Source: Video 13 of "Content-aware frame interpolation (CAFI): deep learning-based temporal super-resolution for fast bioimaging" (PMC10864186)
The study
The authors adapt two deep-learning networks, Zooming SlowMo (ZS) and Depth-Aware Video Frame Interpolation (DAIN), to predict missing images in microscopy series, and compare them with classical interpolation on several kinds of data.

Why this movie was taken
It is a test on 4D data (3D plus time). Human CAR-T cells, made from healthy-donor T cells by retroviral transduction, were filmed live on a lattice light sheet microscope. The fluorescent label is not stated for these cells; the display is greyscale. The data were thinned twofold in time and in z, then refilled. Five panels show the same field: top, Input (thinned) and Ground Truth (GT, full recording); bottom, BIL (bilinear interpolation), DAIN (pretrained network) and ZS (fine-tuned on rotated and mirrored images of this dataset). Each panel prints a clock (probably min:s; 00:04 in the first usable frame, 01:36 in the last) and a z-slice number, which also changes, so different frames may show different depths. Scale bars 8 µm.

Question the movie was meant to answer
How do the images filled in by each method compare with the ground truth, over time and through depth?

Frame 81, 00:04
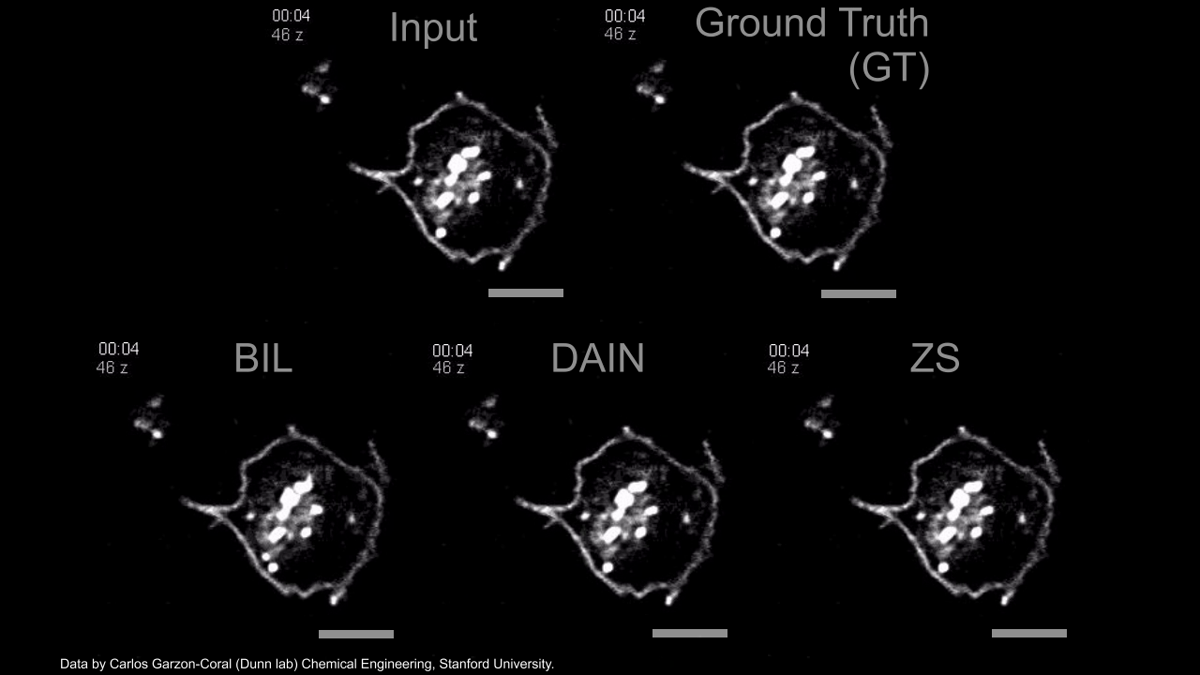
The system is a living human CAR-T cell, a T cell given a synthetic receptor that lets it recognise a chosen surface antigen and kill the cell carrying it. T cells search by remodelling cortical actin, pushing out ruffles and fine protrusions while motors carry endosomes and secretory vesicles along microtubules. Both processes can change within seconds, so sparse sampling in time or depth may miss them. The test is whether interpolation can restore that motion.

In this slice the cell, about 15 µm across, looks polarised or at least asymmetric: its membrane draws out on one side into a tapered, forked extension, while short projections and a thin flap stud the rest of the rim. One plane cannot tell whether the extension is a trailing uropod or an exploring protrusion. The label marks the plasma membrane and bright internal compartments clustered toward the extension, probably endosomes, lysosomes or Golgi; the dimmer region opposite may hold the nucleus. The small separate patch could be a protrusion passing through this plane or part of another cell. No target cell is evident.

This time point was kept in Input, so the close match of DAIN and ZS to GT tests little. BIL nevertheless adds a second spot beside the peripheral vesicle, where that vesicle lay at 00:00, so it blends neighbouring samples even here.

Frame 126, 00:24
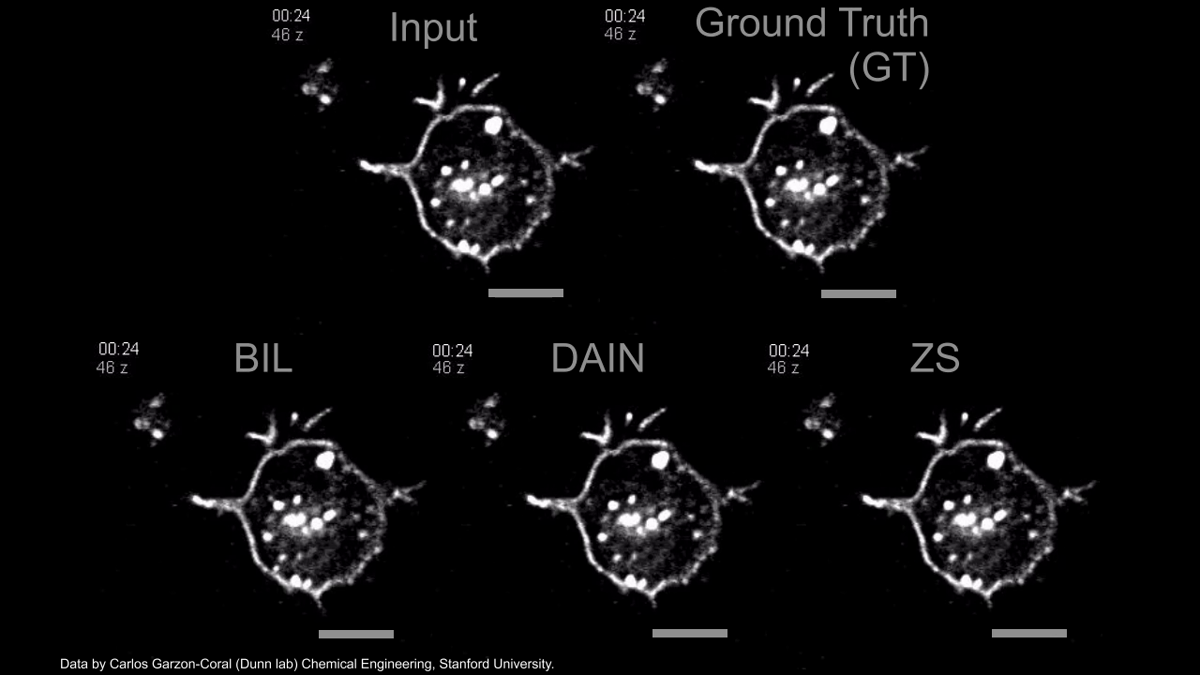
The CAR-T cell rounds up while rebuilding its surface and redistributing its compartments. Since the slice stays at 46, these changes are not from stepping through depth, though structures can still move vertically through it. The broad base of the extension narrows to a thin stalk, probably as cortical actomyosin tension pulls membrane back. New projections appear on an adjacent side after about 10 s, and a pointed tip forms on the side opposite the stalk. Their detached pieces by 00:24 are probably ruffles or filopodia cut by the plane.

The crowded central compartments spread into about ten separate puncta, most widely around 00:20, and a large one ends near the cortex beneath the new projections. It already stands clear of the cluster at 00:06 and is close under the membrane by 00:16. If it left the cluster, it travelled about 4 µm at roughly 0.2 µm/s net, plausible for microtubule motors. The separate patch barely changes, so it is less likely to be a protrusion of this cell.

At the omitted 00:10, GT shows a new projection that BIL and DAIN render faintly and ZS misses. At the omitted 00:18, ZS recovers only about three quarters of the labelled area, losing thin projections and small puncta.

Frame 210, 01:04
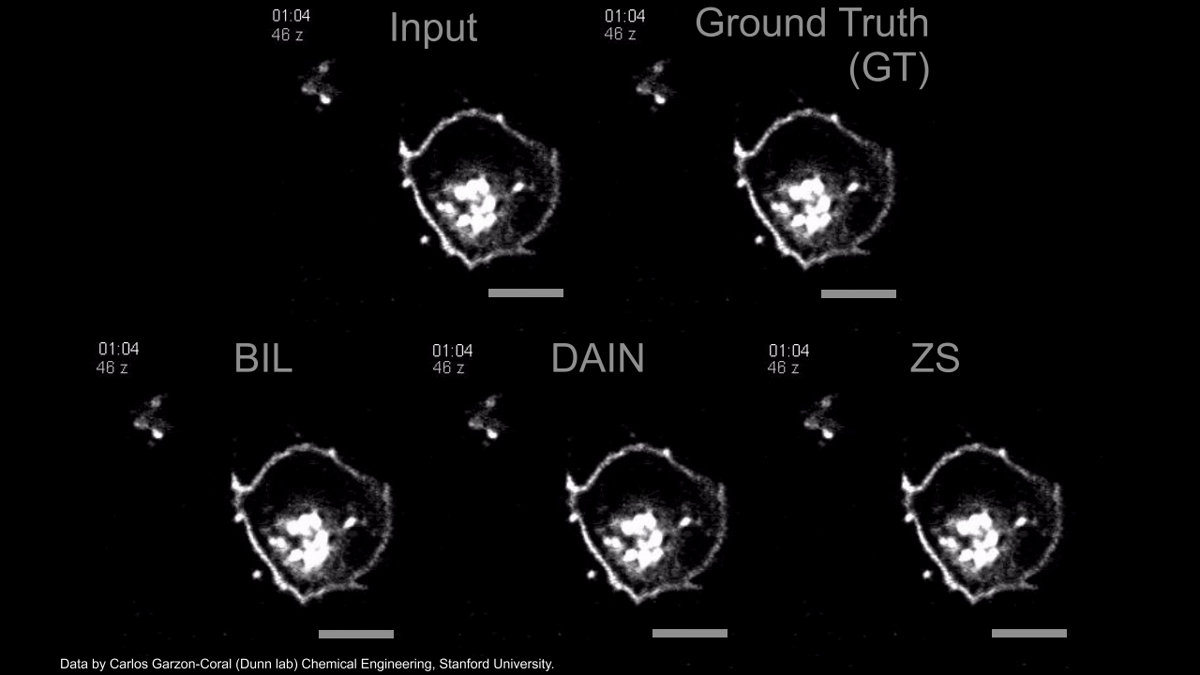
The CAR-T cell cycles through short-lived protrusions, then settles into a smoother outline as its internal compartments gather. The old stalk shortens by 00:30 and is nearly gone by 00:38, which argues against a stable uropod. A second, tapered extension peaks at about 5 µm near 00:40 and is gone from this plane by 00:52. Two finger-like extensions up to about 4 µm long then stand on the former stalk's flank at 00:58–01:00 and are stubs by 01:02. Actin polymerisation probably drives outgrowth, with depolymerisation and cortical tension pulling membrane back, but so fast a loss also suggests tilting out of slice 46.

The large peripheral vesicle is no longer evident by 00:30. The compartments regroup, form a ring about 2.5–3 µm across with a curved body beside it near 00:52, and by 01:04 make a dense, off-centre cluster. The ring could be a swollen endosome, a macropinosome or vesicles around an unlabelled centre. Dynein may be carrying compartments toward the centrosome, but a cluster rising into the plane would look similar. With no target evident, this is not evidence of synapse formation.

At the omitted 00:50, DAIN keeps a lone vesicle near the cortex seen in GT; ZS loses it. At 01:04, a kept time point, agreement tests little.

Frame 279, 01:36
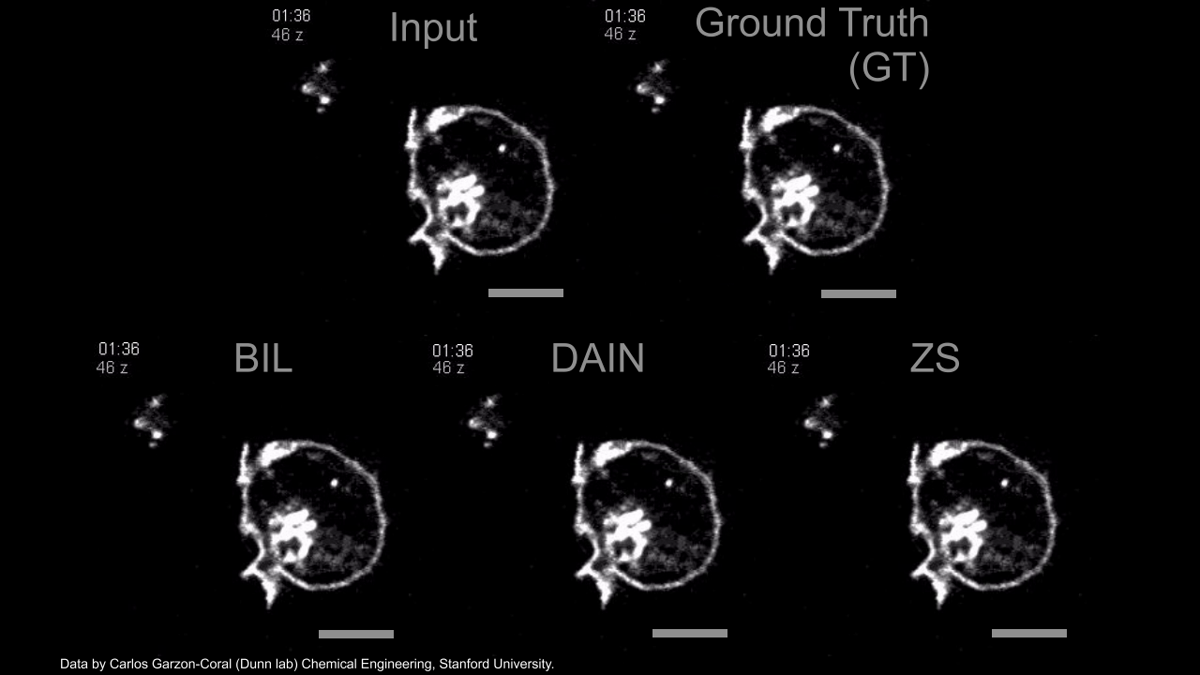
The CAR-T cell becomes protrusive again, and the new membrane activity concentrates on one side. Its outline stays fairly smooth to 01:20. A flap separates from the rim by 01:24, projections emerge farther along the same flank by 01:30, and by 01:36 a forked extension reaches about 4 µm while the opposite rim is smoothly rounded. Locally activated Rac and actin polymerisation probably drive this. The thick bright cortical patch may be a folded ruffle cut by slice 46.

The compartment cluster persists, loosening into an open, ring-like group closer to the protrusive flank. This hints at renewed polarity, though too briefly to show directed migration. A round vesicle appears at the opposite cortex by 01:24 and is gone by 01:36; fusion or movement out of plane are both possible.

At the omitted 01:30, BIL and DAIN draw a faint tail where GT has a detached fragment; ZS largely loses it. BIL also shows the cortical vesicle faintly at 01:20, before GT does.

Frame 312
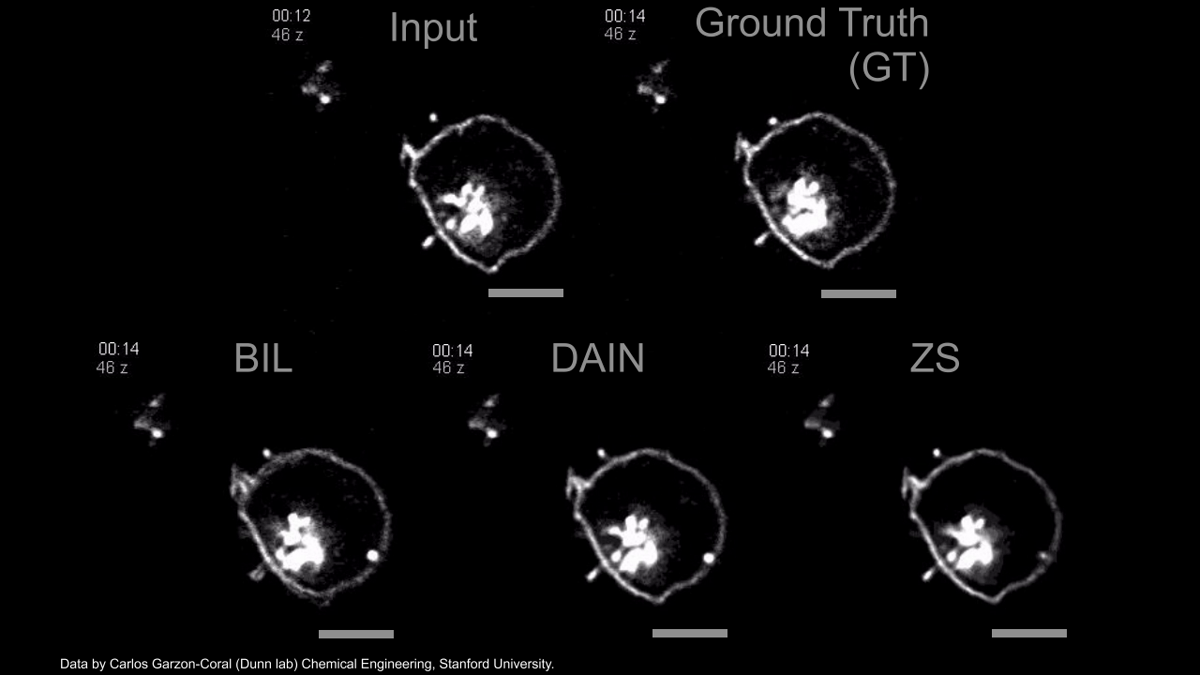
The CAR-T cell does nothing new here. The clock restarts at 00:00, but the pictures are the first pass shown backwards, image for image, so 00:00 to 00:14 on screen is real 01:36 back to 01:22. The forked extension that seems to retract is therefore the one the cell has just built, and its shrinkage says nothing about actomyosin tension.

Read in the cell's own order, the interval shows the flank becoming protrusive. At real 01:22 it is nearly straight, with a short, knob-ended filopodium and a small membrane hook; the thick cortical fold and the forked extension are added by 01:36, probably by actin polymerisation. The compartments start as one compact mass beside that flank and then loosen. A bright vesicle is absent from GT at 01:22, sits at the opposite cortex by 01:24, looks largest at 01:34 and is gone at 01:36, through fusion or movement out of plane. Appearing 1–2 µm wide, it is larger than a single lytic granule, about 0.3 µm in human cytotoxic T cells (PMC4546685), so an endosome or a group of vesicles is more likely.

At the omitted time stamped 00:14, BIL and DAIN draw this vesicle brightly where GT lacks it, borrowing it from real 01:24; ZS leaves only a faint spot, closer to GT.

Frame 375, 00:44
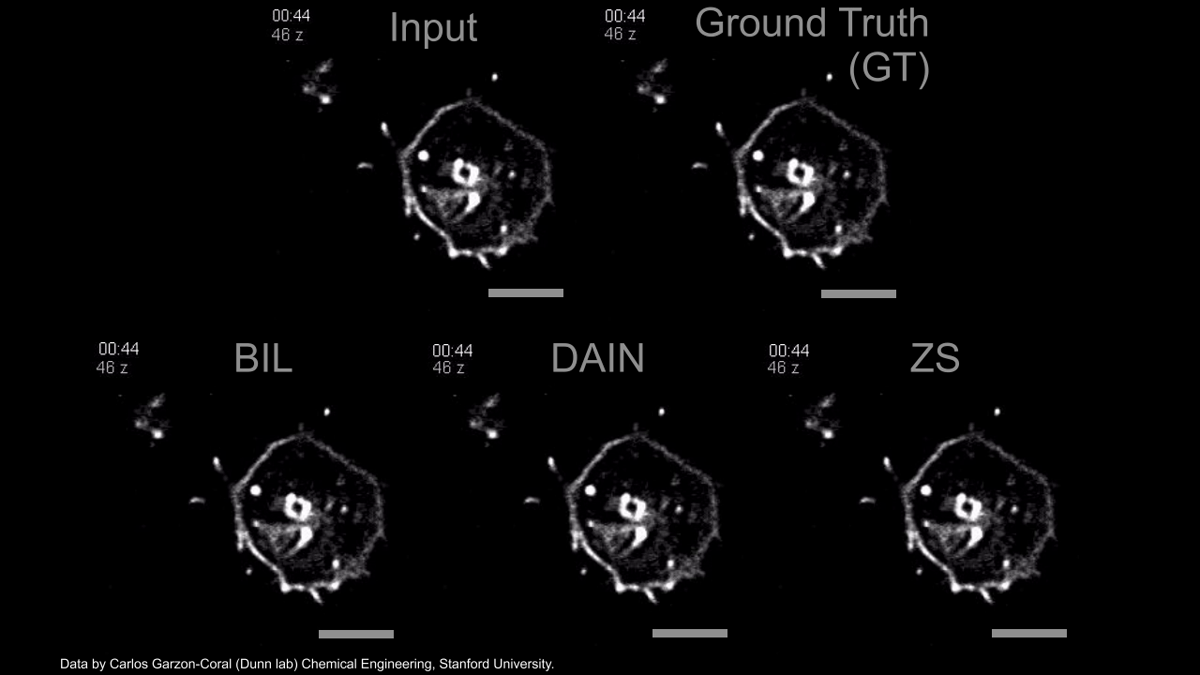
The CAR-T cell is still shown in reverse: the stamps 00:14 to 00:44 cover real 01:22 back to 00:52. The compact cluster that seems to break into a ring is in truth a ring and scattered vesicles that later gathered into a cluster, and the flank that seems to sprout fingers is one that was losing them.

In real order, at 00:52 the compartments form a ring 2.5–3 µm across, a curved body and lone vesicles, one near the flank cortex, while short spikes, probably filopodia, dot the far pole. Two finger-like extensions up to about 4 µm long stand on the flank at 00:58–01:00 and are stubs by 01:02. The compartments then make a dense mass by 01:04; a body about 2 µm wide lies near the flank cortex at 01:10–01:12, and by 01:22 everything bright lies in one compact mass about 5 µm across. Its centre is about 3 µm from the middle of the cell, compared with about 1 µm at 00:52. This favours gathering at an off-centre hub, as dynein draws organelles toward a centrosome, though a hub moving into the plane would look alike.

At the omitted time stamped 00:34 (real 01:02), BIL and DAIN carry over the long fingers of 01:00; ZS shows stubs, closer to GT. At 00:44, a kept time point, agreement tests little.

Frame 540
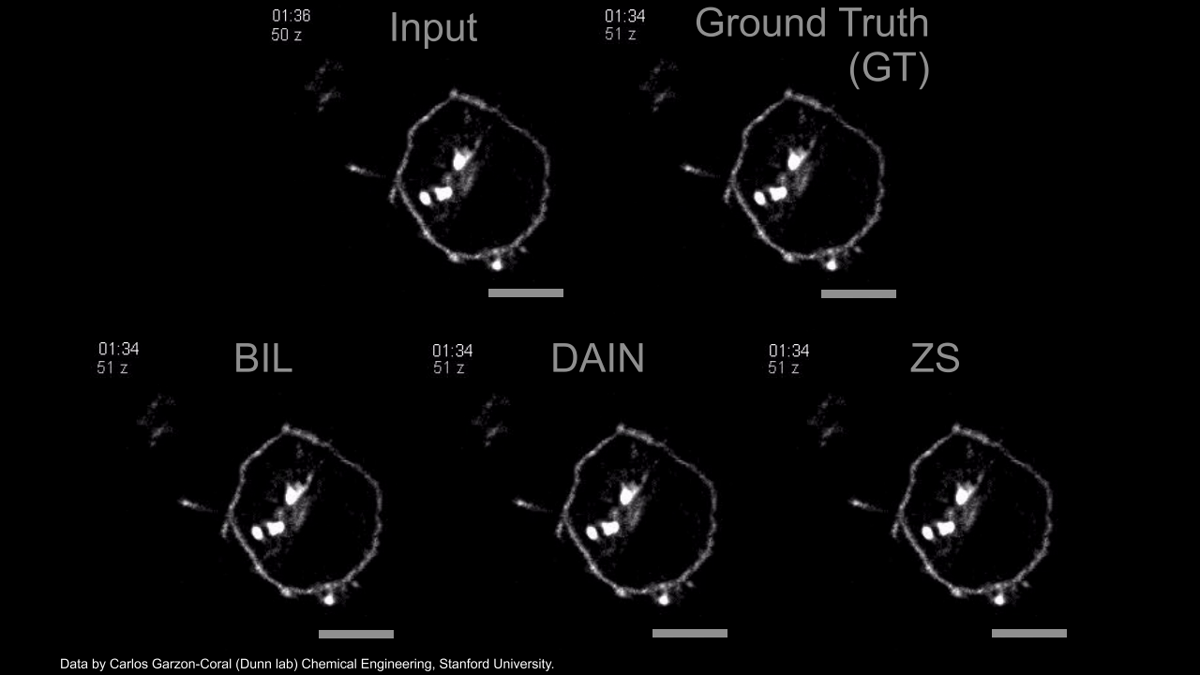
The CAR-T cell is played back to its starting shape, so the single extension on which it seems to settle is the one it began with. The stamps 00:44 to 01:34 cover real 00:52 back to 00:00, with a 2 s slip in the last part. In real order the flank extension, broad-based at 00:00, is a stalk of about 7 µm around 00:14–00:20, while filopodia appear on several other sides; it is a stub by 00:34 and a second, beaded projection replaces it until about 00:50. The compartments start as an elongated cluster, scatter most widely near 00:20, then regroup into the ring of 00:52.

After this, time stands still at real 00:00 and the view steps through depth to slice 51. The extension is now cut into a stub and a distal piece, so it tilts through the plane. Three bright bodies border a broad empty region, supporting a nucleus there. The separate patch fades, so it has limited depth.

At the omitted time stamped 01:18 (real 00:18), ZS loses thin projections and small puncta that GT shows. At 51 all methods match GT, but slice 50 already looks nearly identical.

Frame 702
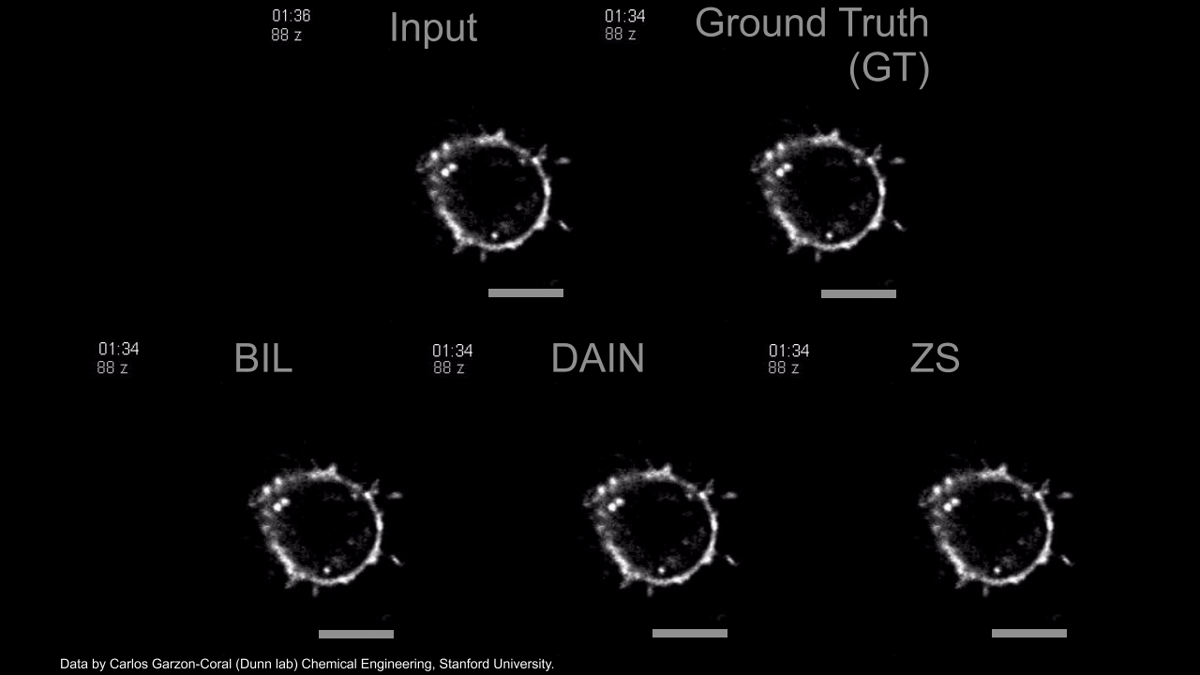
The CAR-T cell is seen here at one fixed moment, its shape at the start of the recording, from slice 51 to 88, so these changes reveal its architecture rather than behaviour. The large bright compartments stay grouped on one side at 57, dwindle to one main body by 63 and are almost absent at 70. This depth-limited, off-centre group fits a hub beside the nucleus, which probably occupies much of the dark interior. Small vesicles appear singly at 76 and 82, and several lie near the cortex at 88.

Toward 88 the cell body narrows from about 16–18 to 12–13 µm, and one side turns hazy from about 70, probably because the plane cuts sloping membrane. Short projections now stud much of the rim, resembling the actin-supported microvilli with which T cells probe surfaces; in lattice light-sheet work on other T cells such projections sweep about 98% of the surface within a minute (PMC9178122). The smoother outline of slice 46 therefore does not describe the whole cell.

The main bodies at omitted slice 57 are recovered by all methods; agreement at 88, a kept slice, tests little.

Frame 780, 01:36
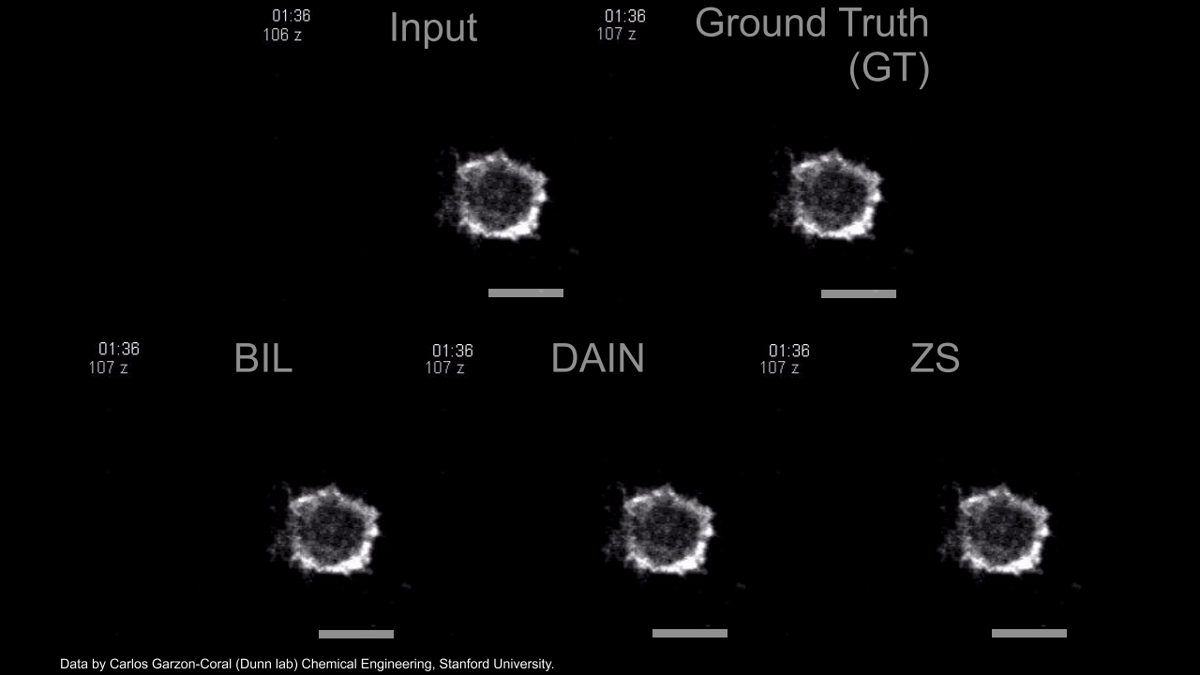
The CAR-T cell is approaching its cap in this depth scan, so the changes mainly describe shape. Its body narrows from about 12–13 µm at slice 88 to about 9 µm at 107, as expected for a rounded cell. No broad, flat sheet has appeared, so there is no sign yet of strong spreading at this end. From 100 the interior fills with haze and the rim thickens, probably because the plane cuts steeply curved membrane and picks up the cap. The short points around the edge fit microvilli or small folds.

The paired vesicles are gone by 94. A single bright vesicle near the opposite cortex is present from about 92 to 98 but absent at 100. It and the rim carry on unbroken as the stamp changes from 01:34 to 01:36, so that change is a labelling step; the whole scan belongs to one moment.

All methods closely match GT at omitted slice 107, but kept slice 106 already looks similar, so this is an easy test.

